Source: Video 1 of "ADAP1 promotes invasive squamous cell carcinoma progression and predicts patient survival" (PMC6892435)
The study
The authors study ADAP1, a GTPase-activating protein for the small GTPase ARF6, in squamous cell carcinoma. In culture they use primary mouse keratinocytes carrying lentiviral vectors that switch on genes when doxycycline is given, and film how the cells move.

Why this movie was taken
It is the control. These keratinocytes carry a doxycycline-inducible nuclear red fluorescent protein (NLS-mRFP) and a second vector that supplies the transactivator rtTA but no ADAP1. Red marks nuclei of cells expressing NLS-mRFP, used in the study to track cell position; the grey image shows all cells by transmitted light. The second vector was added at low dose (under 1 virus per cell), so not every cell need be red. One panel, field 1.70 x 1.27 mm, scale bar 300 µm. The printed clock runs from day 0, 0:00 to day 1, 11:50 (about 36 h), which over 431 frames is about 5 min per frame.

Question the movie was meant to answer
How do control keratinocytes move and what shapes do they take, as a baseline for comparison with cells overexpressing ADAP1?

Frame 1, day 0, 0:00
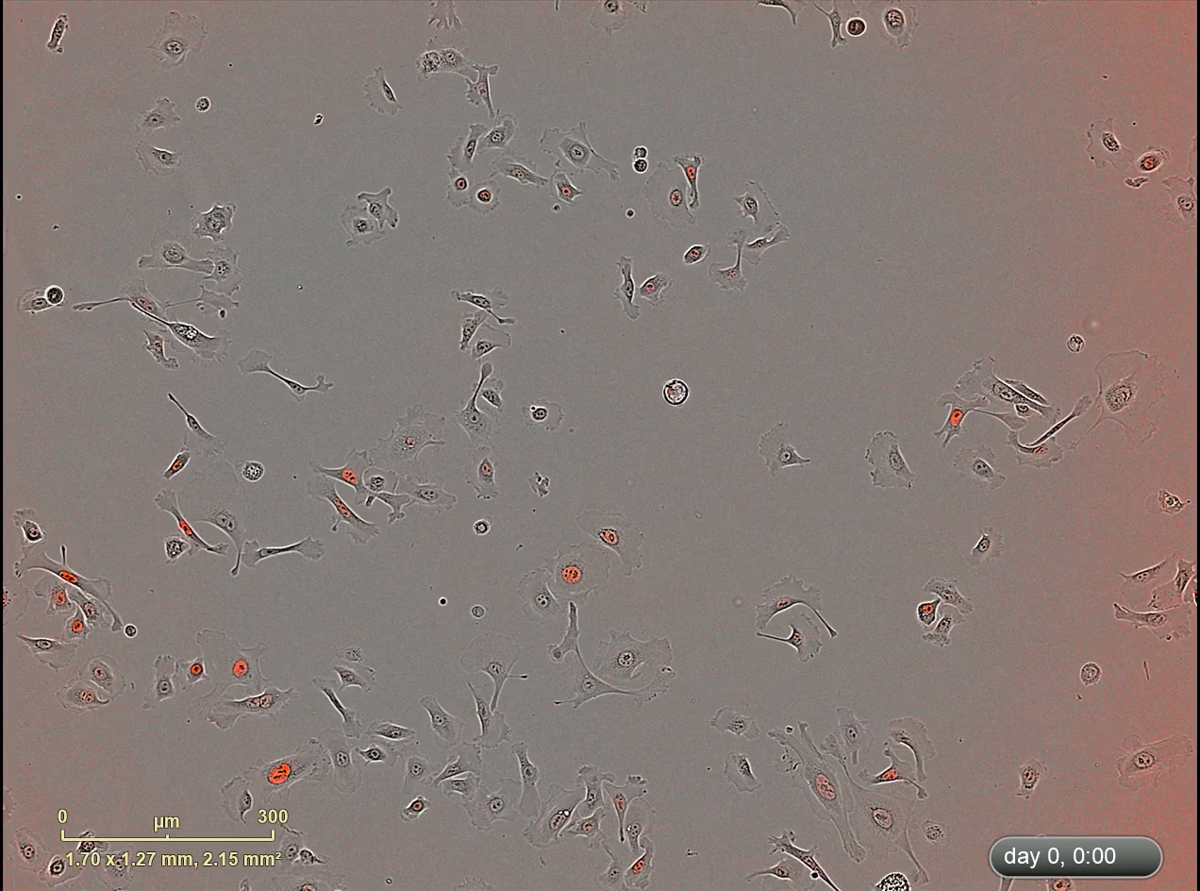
These primary mouse keratinocytes, the cells that build the epidermis, sit sparsely enough that most must crawl as individuals rather than as a sheet. A crawling keratinocyte pushes a lamellipodium forward by actin polymerisation, grips the substrate through integrins, and pulls its rear in by actomyosin contraction. In other cells ARF6 helps this cycle by recycling membrane and integrins and remodelling cortical actin; ADAP1, as its GAP, speeds GTP hydrolysis on ARF6. These cells receive rtTA without added ADAP1, so they show baseline motility with the vectors and reporter in place.

The population is already attached, spread and varied in shape. Many cells have a broad, ruffled lamella on one side and a narrow tail on the other, a front-rear polarity that suggests migration, though one frame cannot show movement. Others are spindle-shaped, and a few are very large and flat, perhaps differentiating or polyploid. Small loose clusters touch without forming a cohesive epithelium. Scattered round, refractile cells could be dividing, poorly attached or dying.

NLS-mRFP marks only some nuclei, at unequal brightness, consistent with low-dose rtTA delivery and variable induction; the diffuse signal along one side of the field is background, so weak nuclei there are hard to score.

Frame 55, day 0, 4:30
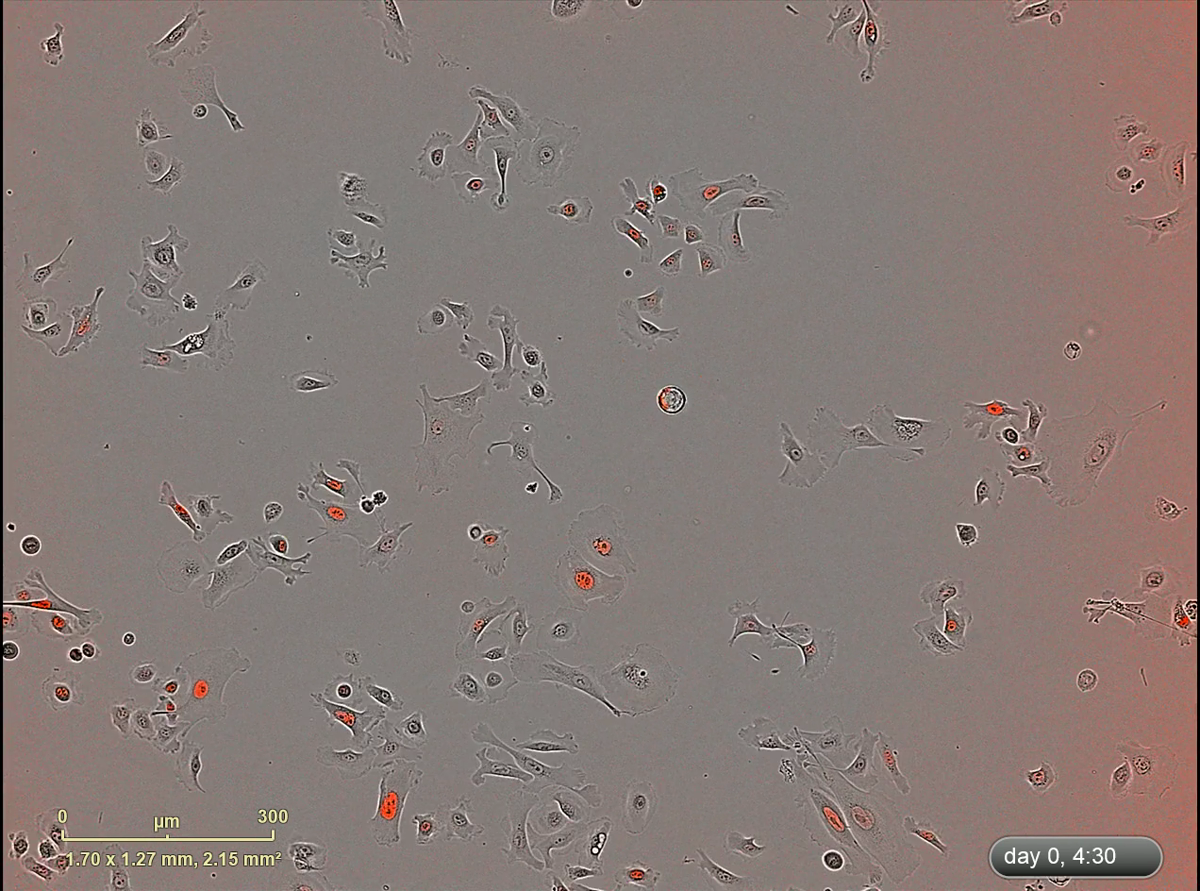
The keratinocytes are actively crawling, mostly as individuals, confirming the migration that their polarised shapes suggested. One large NLS-mRFP-positive cell near the lower edge travelled roughly 150 µm, most of it in the first two hours before slowing, while another large positive cell toward the centre barely moved, so baseline motility varies widely. Shape is transient too: a reporter-positive cell changed from broad to a long, thin bridge by about 3:00, then shortened again, as expected when protrusion outruns rear release and contraction then catches up. Neighbours touch and part without forming a sheet, suggesting weak cell-cell adhesion.

Cells are probably dividing as well: some spread cells round up, and refractile pairs appear before small neighbouring cells, fitting mitotic rounding, cytokinesis and respreading. Not every round cell fits: the isolated one near the field centre stays round and nearly stationary for 4.5 h, long for mitosis, so it is more likely dying or poorly attached.

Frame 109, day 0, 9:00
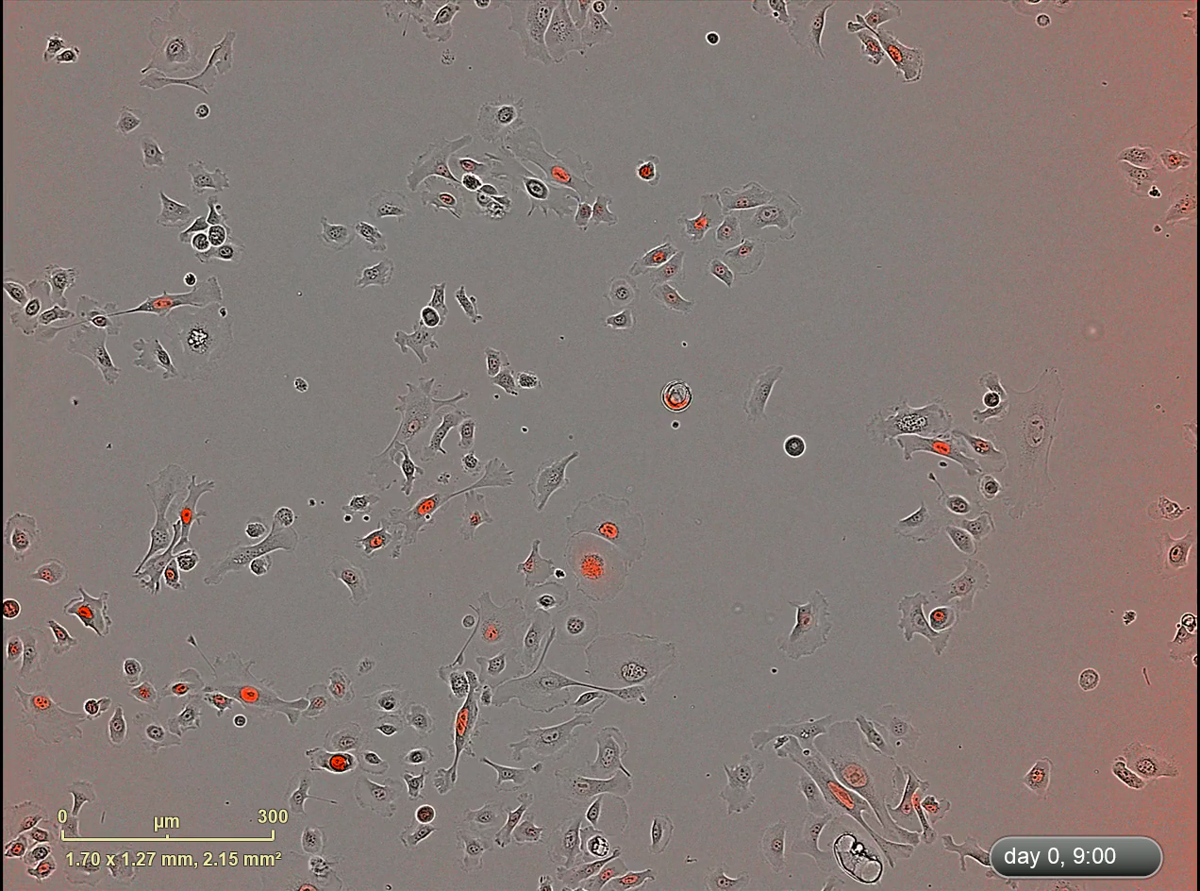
The large NLS-mRFP-positive cell near the centre, which had barely crawled earlier, now goes through an abnormal division. Still flat at 6:55, it disperses its reporter at 7:00 and is a ball filled with it by 7:25, as expected when mitotic nuclear-envelope breakdown releases an NLS protein. After about 40 min it pinches into a large and a small lobe (8:10-8:25), but the lobes merge as it respreads, leaving one flat cell with a single mottled, diffuse reporter area by 8:45. Either a cleavage furrow regressed, or the cell slipped out of mitosis and the small lobe was a bleb. Both would make it polyploid, one possible origin of the giant flat cells.

Other cells probably divide normally: round pairs below it at 6:00 give way to small, spread cells. Migration continues individually. A positive spindle stretches to roughly 240 µm by 7:30, and the large positive cell near the lower edge advances about 90 µm, mostly after 8:00. The isolated round cell is still round after 9 h, a little swollen, with its reporter pressed into a crescent against the rim, further weakening mitosis as its explanation.

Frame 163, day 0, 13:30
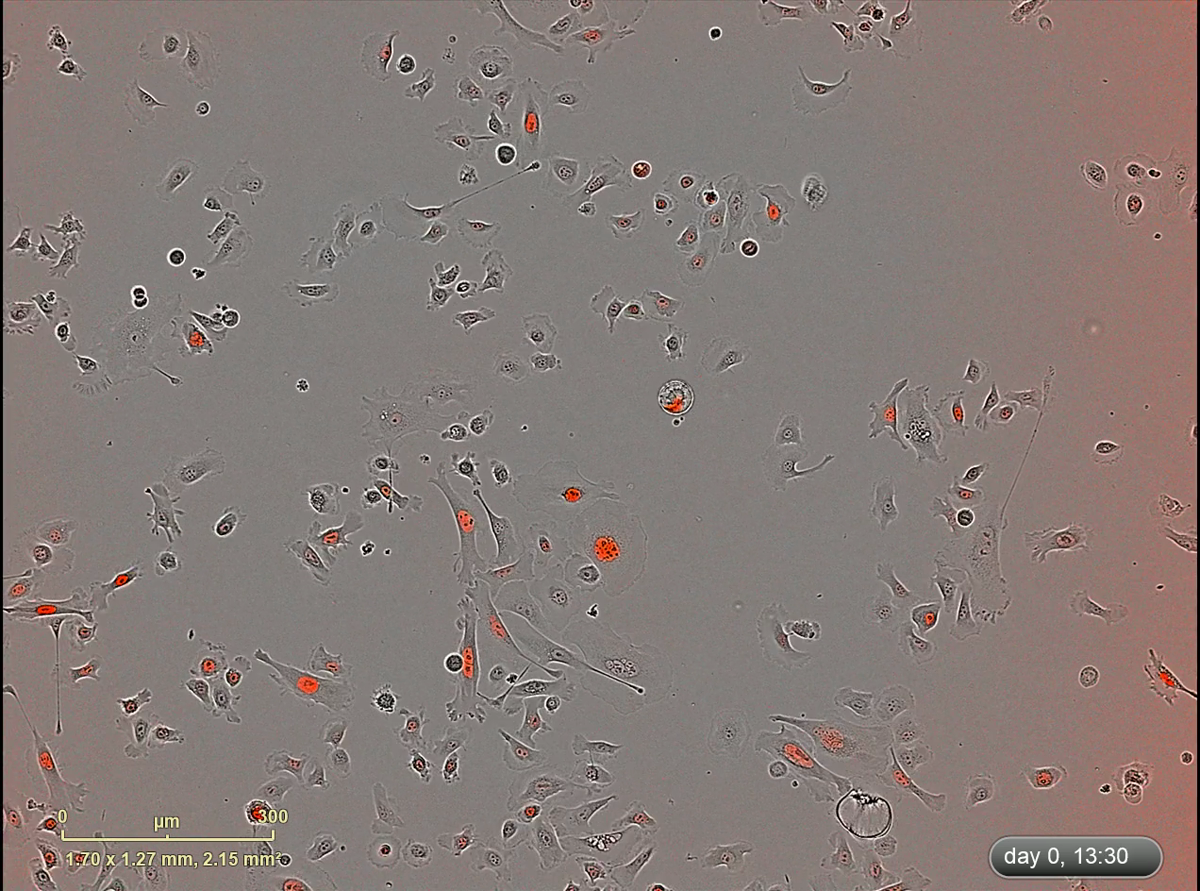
The large NLS-mRFP-positive cell near the centre has re-formed a nuclear compartment without dividing. Its reporter sharpens from a diffuse haze at 9:00 into bright clustered patches by about 10:30, in one giant flat cell, suggesting envelopes re-formed around scattered chromosomes. A second large positive cell, just above the refractile ring, now does the same. Its reporter disperses at 10:55, it is a ball from 11:05 to 11:30, turns lobed at 11:35, and is flat again by about 12:10 as one main cell whose reporter gathers into patches by 13:30. A small dim body tethered to it around 12:00 could be a pinched-off fragment or a neighbour. Failed division therefore recurs in large cells.

Elsewhere, a round cell to the upper right of the central giant becomes a pair by 9:45 and then two spread cells, fitting normal division. The large positive cell near the lower edge rounds by about 10:00 and never respreads; its reporter stays compact, so it is more likely losing adhesion than dividing.

Crawling stays individual. A giant cell on the right shifts its body roughly 190 µm, trailing a thin tail about as long, so its rear adhesions release more slowly than its front advances.

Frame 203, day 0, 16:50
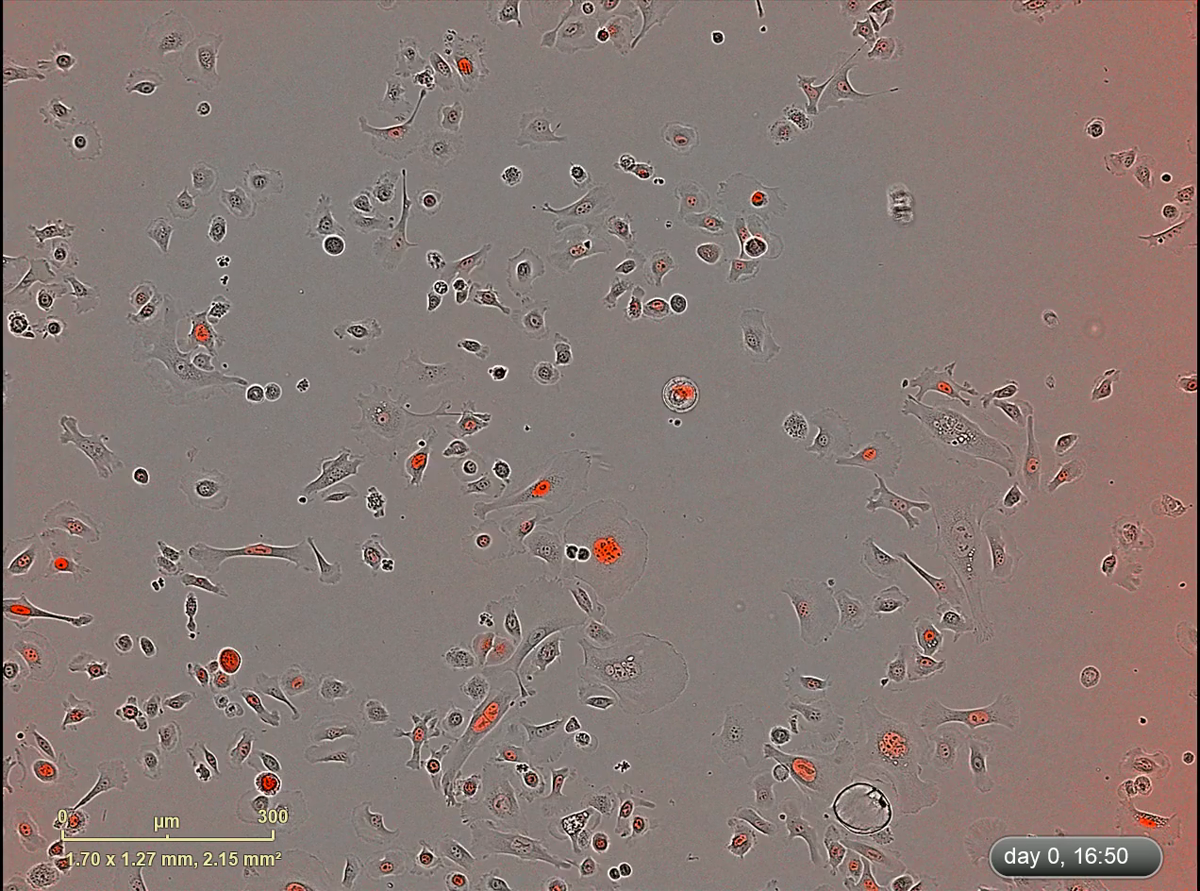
Reporter-positive keratinocytes are now stopping migration to divide, then resuming as spread cells. One elongated cell in the central column disperses its NLS-mRFP at 16:00, is a ball by 16:15, is pinched in two at 16:30, and by 16:40 has become two adjacent, dimmer, diffusely labelled flat cells. Envelope breakdown to cleavage thus takes about 30 min, with nuclear import still recovering at 16:50, unlike the giant central cell, which remains single with clustered reporter patches. Just below, a large elongated positive cell shows two abutting reporter lobes in one body, so it is probably binucleate. The large migrating cell at lower left rounds by 16:15, still tethered by a thin tail, and remains a single round cell at 16:50, probably in mitosis.

Crawling stays individual. A positive spindle stretches to about 200 µm by 16:15; at 16:50 a compact positive cell lies just ahead, probably the same cell recoiling after its rear adhesions released. The giant unlabelled cell on the right has lost its long tail, consistent with delayed rear retraction. The isolated round cell never respreads; it has swollen from about 32 to 44 µm while its reporter stays compact, so degeneration or an engulfed cell inside it are likelier than mitosis.

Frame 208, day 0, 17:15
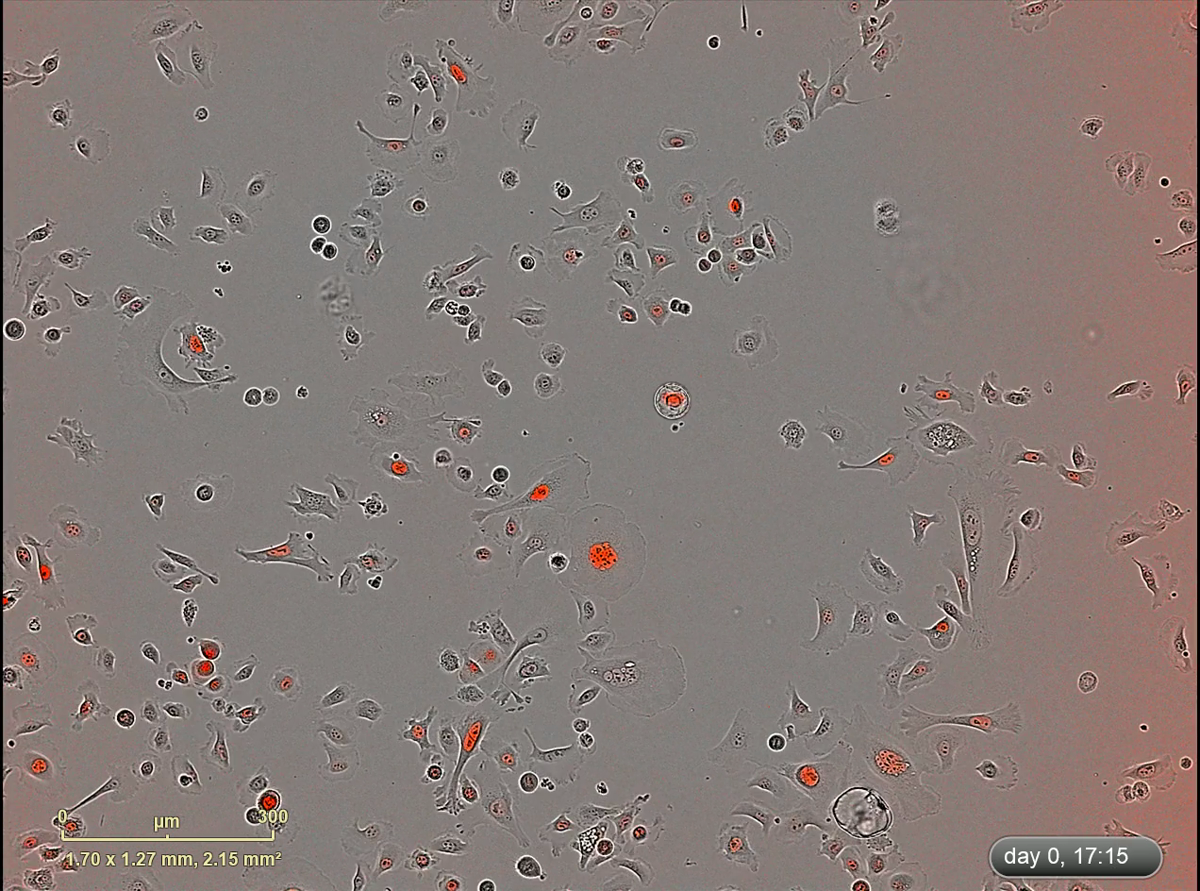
The large lower-left keratinocyte that rounded up while migrating now completes cytokinesis, confirming that it was in mitosis. Its single round body lengthens into two lobes by 16:55 and forms two adjacent cells by 17:00, fast enough to fit actomyosin ring constriction. Both daughters inherit strong NLS-mRFP and are still mostly rounded at 17:15, so respreading lags behind separation. The giant central cell, by contrast, stays single with clustered reporter patches, further supporting failed division there.

Migrating cells shorten at very different rates. The long positive cell at left-centre draws its rear in gradually, by roughly 70 µm over the 25 min from 16:50, while its front advances about 40 µm; it is still about 140 µm long at 17:15, so front and rear are coupled and no abrupt release has happened yet. The positive spindle at the left margin shows the abrupt mode: its process is present at 17:10 and gone at 17:15, leaving a compact positive cell at the edge, probably by recoil. On the right, a vacuolated giant cell contracts into a compact oval around 17:05, without evidence of division.

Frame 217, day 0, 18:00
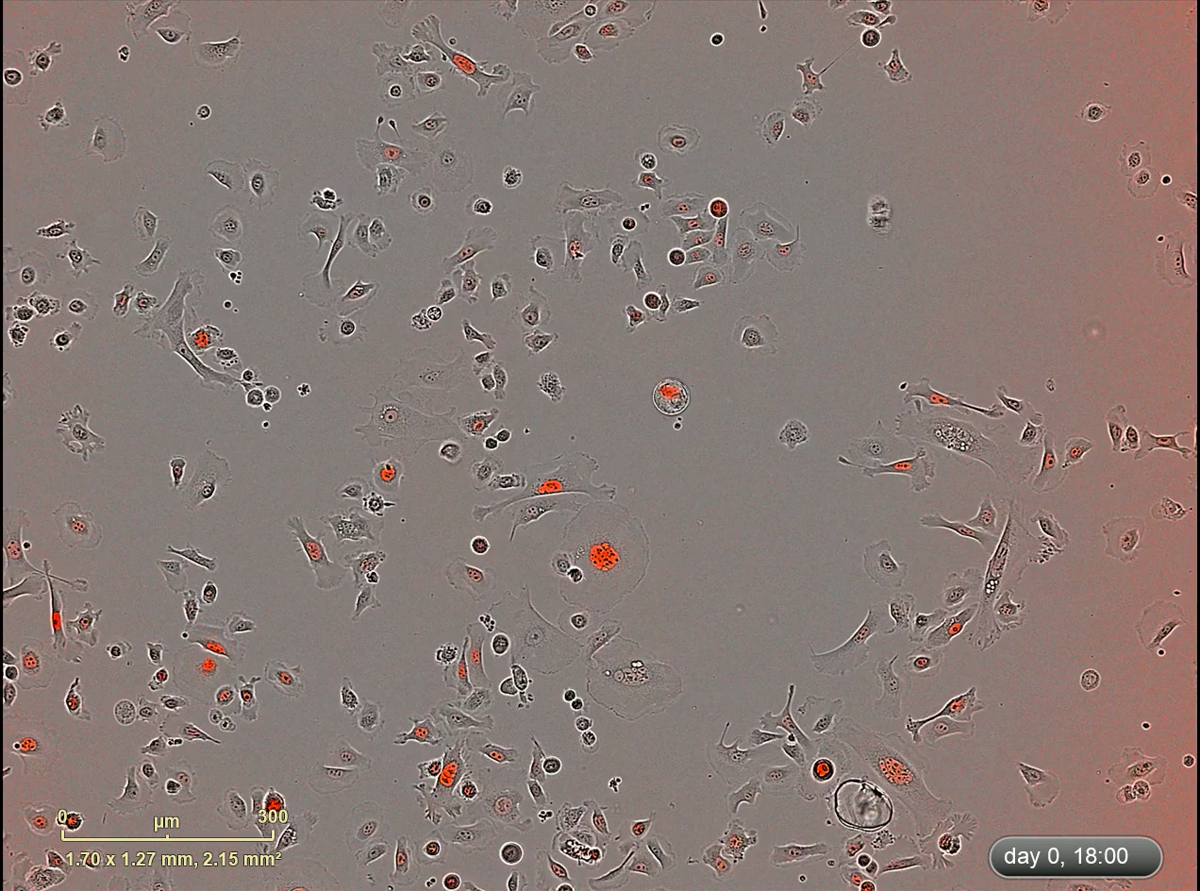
The lower-left daughters now reattach and spread, completing the division: by 17:40 one is elongated and the other flat, within about 40 min of separating. Their reporter is still partly diffuse at 18:00, probably because nuclear import is recovering. Two other positive keratinocytes round up by 17:40, and the reporter separates them. In the upper-central cluster it fills the whole ball, fitting mitotic envelope breakdown. In the cell beside the large refractile ring it stays a compact nucleus inside dark cytoplasm through 18:00, so that cell has contracted with its envelope intact and need not be in mitosis.

Crawling cells keep switching shape and direction. The left-centre positive cell now collapses to about half its length by 17:25, most of it between 17:20 and 17:25, then re-elongates along a steeper axis, suggesting that retraction lets it set up a new front. A spindle near the lower right loads and releases in the same way: it stretches from about 165 to 200 µm until 17:45, then shortens to about 110 µm by 17:50. The vacuolated giant that contracted earlier has spread out again as one cell, so its rounding was not division. The giant central cell also remains single.

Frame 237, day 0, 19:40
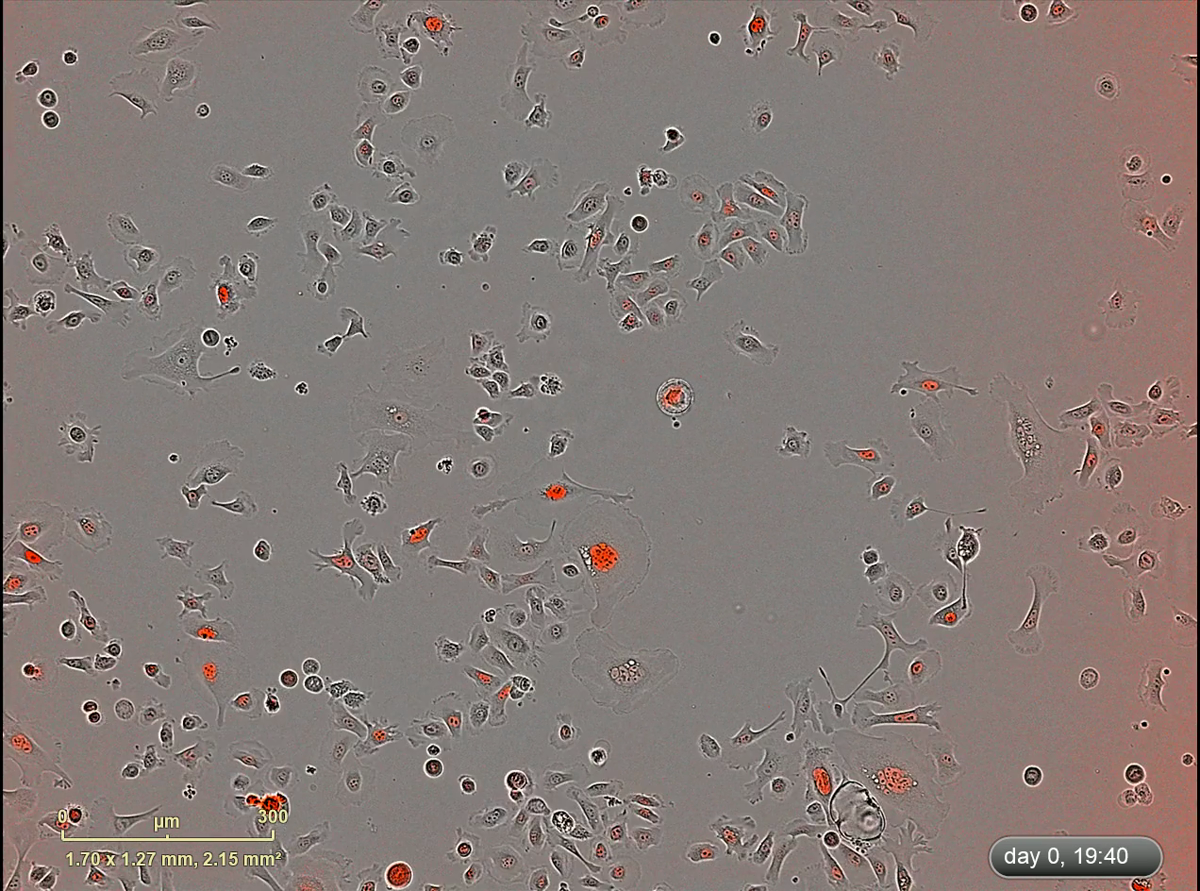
Rounding does not always mean division here. The NLS-mRFP-positive keratinocyte beside the large refractile ring re-extends by about 18:50 as one cell, and its reporter stayed nuclear throughout, so it contracted in interphase rather than slipping out of mitosis. In the upper-central cluster, the reporter-filled ball gives way to weakly labelled spread cells, suggesting division, though crowding obscures the lineage. The large positive cell with two reporter lobes crawls about 130 µm to the lower edge, rounds at 18:50 with those lobes intact, re-extends by 19:15, and rounds again; its reporter fills it only from about 19:35, so it enters mitosis then. A bright round cell above the scale bar breaks up into blebs from about 19:25, fitting death after long loss of spreading.

The lower-left daughters now have compact reporter signal, consistent with restored nuclear import. They move apart, and the lower one grows a tail by 19:25 as it repolarises.

Stretch and recoil continue. The left-centre positive cell lengthens to about 170 µm, turns by 19:05, then shortens, while the long vacuolated cell on the right collapses into a compact body with thin tethers by 19:40, suggesting contraction ahead of complete adhesion release.

